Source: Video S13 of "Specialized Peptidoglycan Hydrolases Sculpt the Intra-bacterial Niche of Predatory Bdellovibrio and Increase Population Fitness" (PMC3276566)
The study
The authors examine two Bdellovibrio genes, bd0816 and bd3459, related to dacB/PBP4 (peptidoglycan endo/carboxypeptidases), and test what they do in predation using gene deletions, microscopy, enzyme assays and a crystal structure.

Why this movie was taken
To look at the effect of Bd3459 alone, without any predator. E. coli TOP10 carry a plasmid with wild-type bd3459, including its signal sequence for periplasmic export, under the arabinose-inducible araBAD promoter. Overnight-grown cells sit on a 1% agarose-YT pad with kanamycin and 0.2% L-arabinose, which induces expression from time zero. The pad is not osmotically stabilised. Companion movies use an active-site variant (S70A) or an osmotically stabilised medium. Single panel, transmitted light (phase contrast, 100x objective), no fluorescent marker; no Bdellovibrio are added. The movie covers 0-6 h after induction. Methods give 2.5 min resolution, but the file has 58 frames (about 25 distinct), so the interval between frames is uncertain. Playback 3 frames per second. Scale bar length is not stated.

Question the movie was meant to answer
Does producing Bd3459 affect the shape, growth or division of E. coli on this medium, and if so how and when?

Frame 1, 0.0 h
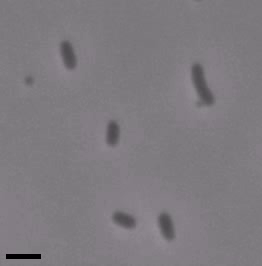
These E. coli are still ordinary rods, because induction has only just begun and little or no Bd3459 can yet have reached the periplasm. An E. coli cell keeps its shape through its peptidoglycan sacculus, a thin mesh of glycan strands cross-linked by short peptides, which holds the membrane against turgor. To grow, the cell must cut cross-links and insert new strands in balance: MreB-guided synthesis lengthens the side wall, and the FtsZ-organised divisome builds the new poles. Native PBP4-family enzymes such as DacB cut cross-links and trim peptides at controlled levels. Here arabinose should switch on a predator's relative of these enzymes, exported by its own signal sequence, and the question is whether the host wall machinery can cope with it. With no osmotic support in the pad, a weakened wall would have to bear the full turgor.

The five cells in clear view are evenly phase-dark, so their cytoplasm is dense and they look intact, with smooth sides and rounded poles. Four are short, as expected of cells from an overnight culture that divided as growth slowed; the fifth is longer and slightly bent, perhaps nearer division, though no constriction is resolved. They provide each cell's own baseline for shape.

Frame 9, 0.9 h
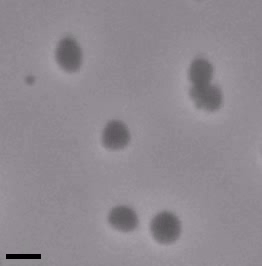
The E. coli are losing control of their width: all five rods have swollen into round or lobed cells, as expected if exported Bd3459 cuts peptide cross-links faster than the host replaces them and turgor pushes the loosened wall outward. In the only image between the start and now, two short cells bulge on one flank and a third is already broadly swollen, so failure can start locally, while a fourth and the long cell still elongate as rods. Onset therefore differs between cells, probably with induction or export.

The short cells roughly double in width but gain only about 7-18% in length, and every cell's projected area more than doubles. Elastic stretch cannot supply that much: E. coli envelopes cannot stretch elastically even by 15-30% (PMC10350831). The cells have probably added envelope material, but without rod guidance. The long cell now has two lobes around a waist, perhaps where septal wall yields less. All stay phase-dark, so the envelope holds. In the companion S70A movie the cells remain rods and divide, which points to catalysis, not protein load. Onset cannot be timed: the intermediate image is labelled 0.1 h, yet the long cell is already nearly 40% longer, too much for six minutes from an overnight culture.

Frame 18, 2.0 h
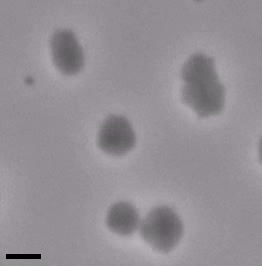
The E. coli keep enlarging without dividing, so biosynthesis and envelope expansion apparently continue while the wall can no longer direct growth into a rod. All five cells gain projected area, from about 1.3-fold in the smallest to about 1.75-fold in the central cell; the smallest now touches its neighbour, which gained about 1.6-fold. They remain phase-dark, with slight paling in the long cell, and their summed darkness rises about 1.5-fold, nearly as much as their area. That is only a rough guide to mass, but it suggests that cytoplasmic material accumulates along with water. Sustained enlargement also needs new membrane and probably new peptidoglycan, inserted into a sacculus that Bd3459 would keep loosening.

The long cell widens until its waist largely fills in, leaving one broad, irregular body, so any septal wall there gives only weak resistance and a completed septum is unlikely. FtsZ rings may fail to close around so wide a cell, but division proteins are not visible. No cell in view has lysed despite the lack of osmotic support. The enlargement appears as one step between two images, which hides its true rate.

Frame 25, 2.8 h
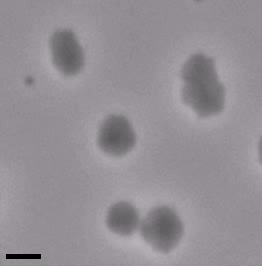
The E. coli cannot be followed through this interval, because the movie holds the 2.0 h image throughout and no new exposure of the cells appears. The swollen, phase-dark bodies and the long cell's shallow notch are the earlier state shown again.

This is therefore not a pause in swelling, a balance between turgor and wall tension, or a growth arrest. Nor does the absence of lysis, constriction or rod recovery count as an observation here. Whether Bd3459 went on loosening the sacculus during this time can only be judged from a later image.

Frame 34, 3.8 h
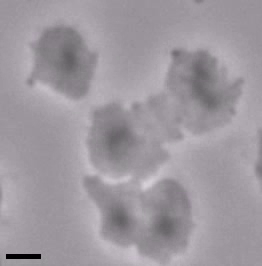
The E. coli are no longer just rounded: all five spread into broader, thinner and mostly ragged bodies, suggesting that the sacculus has lost much of its power to contain them. Two new images show this. In the first, projected area rises about 1.5- to 1.9-fold and summed darkness rises almost as much, so growth probably still contributes; the lone cell stays smooth and round, the lower neighbour is largely smooth, and the central and long cells turn jagged, so the wall probably yields unevenly. The long cell's waist is notched again, so its former middle may still yield differently. In the second, area rises further, most clearly in the lone cell, which gains corners and projections, while total darkness hardly rises: spreading now outruns the gain in material.

Each cell keeps a dark core near its former body, surrounded by a paler margin. Probably the agar confines a weakened cell that spreads thin, leaving it thickest at the core, with water uptake diluting the cytoplasm. Leakage could also make pale margins; the cores argue against complete lysis but cannot prove intact membranes. The central and long cells now meet through a pale sheet, where fusion and overlap cannot be distinguished. None shows a clear division.

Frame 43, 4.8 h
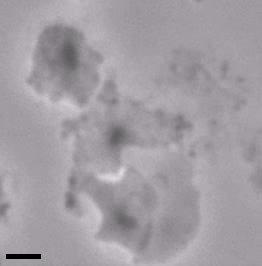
The E. coli envelope is now failing outright in at least one cell: the long cell has almost certainly lysed, losing its dark core and continuous margin and leaving scattered granules, probably membrane fragments and aggregated cytoplasm. A partly visible cell at the edge of the field has likewise been replaced by pale granules, so it has probably lysed too. This fits a sacculus so weakened by Bd3459 that, without osmotic support, turgor finally tears the membranes; later work also describes E. coli expressing Bd3459 as rounding, swelling and finally bursting (PMC4686830). Everything changes between two images, so neither the speed of rupture nor the order among cells can be read.

Failure is uneven. The lower neighbour of the touching pair has largely lost its core and spread into a pale sheet, yet keeps a fairly smooth outer edge, so it may be extremely thinned and diluted or already leaking. Its partner, the central cell and the lone cell retain dark cores within ragged margins, which suggests that they still hold much of their contents. The central cell's surviving core also argues against an open cytoplasmic connection with the lysed long cell, making overlap likelier than fusion there.

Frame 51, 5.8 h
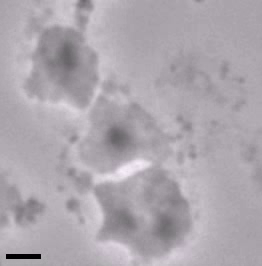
Some surviving E. coli have pulled in or shed their thin margins, but none recovers a rod. The touching pair, including the pale sheet, covers about a third less area than before. The central cell loses its side extensions and becomes somewhat more compact around its core. The lone cell loses its side projection but keeps much the same area.

The lower neighbour again has a distinct dark core in the place where it lay before the sheet spread, so it had probably thinned without lysing. The pair's summed darkness also returns to about its earlier level, which fits retraction of a thin layer better than loss of contents; water loss or a focus shift could contribute. The two cells now look like one two-cored body, but fusion is not established.

The long cell remains only faint granules, consistent with irreversible lysis. Fresh granules lie beside the central cell, above the lone cell and at the field edge. They could be envelope shed from ragged margins or debris from cells that lysed, including cells outside the view. The retraction appears between two images, so its speed is unknown. By the last new image, Bd3459 expression has been followed by lost rod shape, no visible division and uneven envelope failure.

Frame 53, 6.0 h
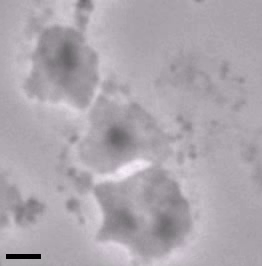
The E. coli are not imaged anew at the end of the movie: the last image is simply held, so the lone, central and touching cells with their dark cores, and the scattered granules of the long cell, are the state already described. The stillness says nothing about whether the survivors have stabilised.

Their density suggests that they still hold cytoplasm, but not that their membranes are intact or that they could grow again. No cell has visibly divided or regained a rod shape in any image, whereas in the companion S70A movie the cells lengthen as rods and divide on the same kind of pad. That contrast supports catalysis by Bd3459 as the cause. If the enzyme is still being made, new wall would probably be cut as it is inserted, but neither expression nor cross-linking is visible here.

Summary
An E. coli rod is held against turgor by a cross-linked peptidoglycan sacculus, and it grows as a rod only if cutting and insertion of wall stay balanced. Exported Bd3459, a relative of PBP4, probably tips that balance toward cutting. The movie holds only eight different images, so every time is approximate. At 0 h the five cells were smooth, dense rods. By 0.9 h all had swollen, some bulging first on one flank, and projected area had more than doubled. By 2.0 h they were larger and round or lobed, still dense and undivided, so growth apparently continued without rod-shaped guidance. The 2.8 h view is the 2.0 h image shown again. By 3.8 h the cells had spread into thinner, mostly ragged bodies around dark cores, probably as weakened cells flattened under the agar. By 4.8 h the long cell had almost certainly lysed to granules, and a cell at the field edge probably had too. The other four still had cored, irregular bodies in the last image, shown from 5.8 to 6.0 h; the touching pair and central cell were more compact than at 4.8 h. None regained a rod shape or visibly divided.

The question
The movie answers for shape: after induction, all five rods lost their form by 0.9 h, later spread (3.8 h) and in one case lysed (4.8 h). Growth continues at first, since area and summed phase-darkness rise together by about half at each early step; in the last spreading step before 3.8 h area still rises but darkness hardly does. Phase contrast is only a rough guide to mass. No division was seen, but crowded, overlapping sheets could hide late events. The companion S70A movie, where cells stay rods and divide, supports catalysis as the cause. In the companion movie with osmotic support, wild-type Bd3459 still rounds and enlarges the few cells in view, but none clearly lyses, so rounding does not depend on this pad while bursting probably does. Later work also reports rounding, swelling and bursting with Bd3459, reduced by its inhibitor Bd3460 (PMC4686830).

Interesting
First, dark cores persisted near the original cell bodies while the margins thinned (3.8–6.0 h). They could be condensed cytoplasm or nucleoid, or simply the thickest part of a flattened cell. The cores are clear, their identity is not. DNA and membrane dyes with cytoplasmic GFP would distinguish these.

Second, the lower touching cell largely lost its core at 4.8 h, then by 5.8 h had a dark core again in its earlier place, and the pair's area fell by about a third. It may have thinned reversibly, so pale sheets need not mean lysis. Confidence is moderate, since focus or overlap could contribute. Cytoplasmic GFP, propidium iodide and z-stacks would test this, and differently labelled neighbours would test fusion.

Third, the longest cell was the only one of the five to lyse clearly; its waist filled in by 2.0 h, then was notched again in the next image. Longer cells, or former division sites, might be more vulnerable. This is a guess from one cell. Many tracked cells, with labelled FtsZ, fluorescent D-amino acids and a Bd3459 reporter, could separate length from expression level.

